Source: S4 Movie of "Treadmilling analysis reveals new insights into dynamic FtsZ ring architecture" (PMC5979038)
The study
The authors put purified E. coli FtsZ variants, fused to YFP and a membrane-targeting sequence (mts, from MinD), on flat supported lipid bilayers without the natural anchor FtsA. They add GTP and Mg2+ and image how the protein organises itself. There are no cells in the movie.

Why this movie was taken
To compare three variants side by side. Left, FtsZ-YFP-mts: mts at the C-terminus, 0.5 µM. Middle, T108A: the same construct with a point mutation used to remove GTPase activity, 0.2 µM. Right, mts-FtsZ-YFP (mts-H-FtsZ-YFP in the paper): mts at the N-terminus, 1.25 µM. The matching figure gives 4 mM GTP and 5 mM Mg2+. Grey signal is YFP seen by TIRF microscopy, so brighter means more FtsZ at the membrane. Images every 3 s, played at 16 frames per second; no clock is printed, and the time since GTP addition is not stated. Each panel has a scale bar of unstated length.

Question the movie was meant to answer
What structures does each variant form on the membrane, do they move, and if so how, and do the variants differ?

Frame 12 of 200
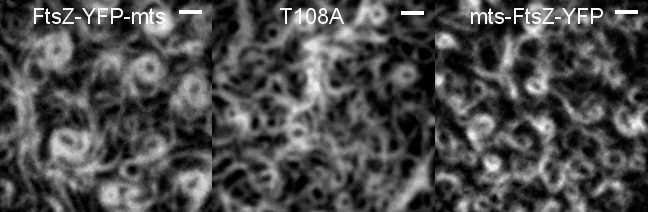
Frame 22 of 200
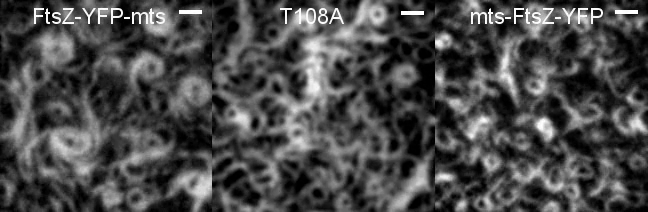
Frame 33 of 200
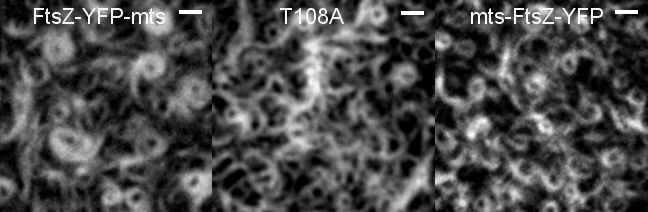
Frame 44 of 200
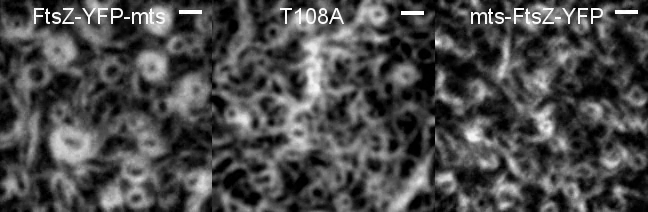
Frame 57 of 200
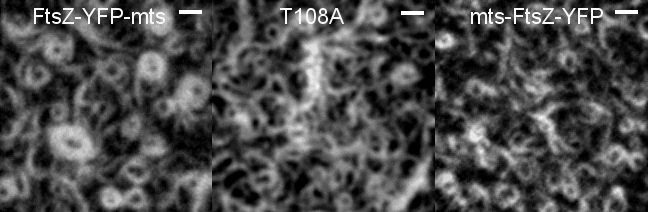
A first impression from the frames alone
Moving the membrane anchor to the other end of FtsZ reverses the direction of circulation. In 60 s windows, the earlier rim tracking gave 58 of 64 FtsZ-YFP-mts readings clockwise as displayed, 83 of 97 mts-FtsZ-YFP readings counter-clockwise, and an even split for T108A. A planar curved polar filament viewed from one side keeps its handedness unless the face on the lipid is flipped. The reversal therefore implies that attachment has a component perpendicular to both curvature and polarity, possibly because the filament is twisted or helical. Alternatively, the two constructs could bend along different directions.

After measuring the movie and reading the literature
Moving FtsZ's membrane anchor reverses ring rotation
Rings of the bacterial division protein FtsZ turn mostly clockwise when tethered to a membrane by one end of the protein and mostly counter-clockwise when tethered by the other; this is real in the movie, but it is already the headline result of the source paper.

FtsZ filaments are polar and curved, so on a flat membrane they chase round rings. The first reader saw that rings anchored by the C-terminus turn clockwise, rings anchored by the N-terminus counter-clockwise, and GTPase-mutant rings neither way.

I re-measured this with an automatic ring finder and rim kymographs. Among well-closed rings in 60 s windows, 92 of 103 FtsZ-YFP-mts readings were clockwise and 87 of 108 mts-FtsZ-YFP readings counter-clockwise; T108A gave 48 against 34. Shuffled frames and random centres showed no bias, and synthetic rings came out with the right sign. Drift is negligible. Kymograph bands tilt oppositely. Readings repeat the same rings, and there is one field per construct; by site the counts are 31 of 35 clockwise and 44 of 69 counter-clockwise.

Some measurements were weaker. Without selecting closed rings the right panel gave 48/92, and 89/111 in 30 s windows. Open objects there were even, 19/22, so much of the weakness comes from arcs and gaps. The most closed T108A rings split 17/5, but none of those clockwise readings passed the strength cut.

The clockwise sense recurs in S1 (329/91) and S5 left (42/18); T108A in S5 is balanced (31/29). No other movie shows the N-terminal construct, so its sense rests on one panel and the paper's figure. Pixels cannot exclude a mirrored panel, though Methods mentions no flip.

The likely explanation is that the two anchors lay opposite faces of the same filament on the lipid. That is inference: the movie does not show which face is down, or whether the filament is planar, twisted or helical. The constructs also differ in concentration, linker and YFP position. The dependence on GTP hydrolysis is supported by the paper's T108A assays.

None of this is new. The abstract states the reversal and, in nearly the first reader's words, the perpendicular attachment component and helicity. Fig 4 plots opposite slopes with 34 and 25 nm/s; the text gives N=60 and 50. Fig 6 draws both models, and the Discussion makes the two-curvature argument. Later work found both senses in cone-shaped membranes, and clockwise rotation is known with ZipA anchoring.

What remains is small: 15 of 85 strong N-terminal readings turn the wrong way, against 2 of 81, probably because those rings are fainter and more crowded. I score the finding low.

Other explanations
1. Mirrored N-terminal panel: could mimic the result and pixels cannot exclude it. Against: one TIRF instrument in Methods, no flip mentioned in the passages searched; Fig 4B and N=50 rings agree, but come from the same group's data. About 4%.
2. Analysis artefact (drift, noise, aliasing). Against: balanced shuffles and random centres, drift at most 0.4 px, bias grows with ring quality and window length. About 1%.
3. Each anchor stabilises a different bending direction, rather than the same filament turned over. Not excluded; about 15%.
4. Concentration (0.5 vs 1.25 uM), density, affinity, linker or YFP position causes the reversal rather than anchor end. S1 stays clockwise over seven windows as the membrane fills, against density alone, for the C-terminal construct only. About 5%.
5. Wrong-way readings as true opposite rotors. Among open right-panel objects they are half (12 of 24 above the cut); among closed ones 15 of 85, so most are probably arcs or gaps. The remaining 15 are unexplained.

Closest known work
PMC5979038 (opened; source): the same observation and the same interpretation, nearly word for word; nothing substantive is left as new. PMC8175707 (passages opened): same FtsZ-YFP-mts; on cone-shaped membranes vortices rotate both ways, torsion proposed from lipid-tube coiling; no anchor switch in passages read. PMC6016244 (passages opened): FtsZ held by low-density ZipA also turns clockwise; no reversal. PMC10709145 (passages opened): heavily clockwise-biased FtsZ trajectories modelled as signed curvature; no anchor switch in passages read. PMC6566678 (passages opened): N-terminal covalent anchoring by AFM, shape depends on attachment and torsion; no rotation sense. PMC7320174 (passages opened): membrane binding changes treadmilling speed; no reversal found.

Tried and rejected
Drift, shuffled frames and random centres as causes: rejected. Unselective large-radius detector: weak right-panel bias (48/92; 30 s windows 89/111), explained in part by open arcs and gaps (19/22 even). Ring score as an explanation of wrong-way readings: only a small difference; ring closure separates them better. T108A residual rotation: 8 of 140 readings pass a 5% null; the 17/5 split in its most closed rings goes against a perfectly even split but has no strong readings. Mirroring: not testable from pixels.

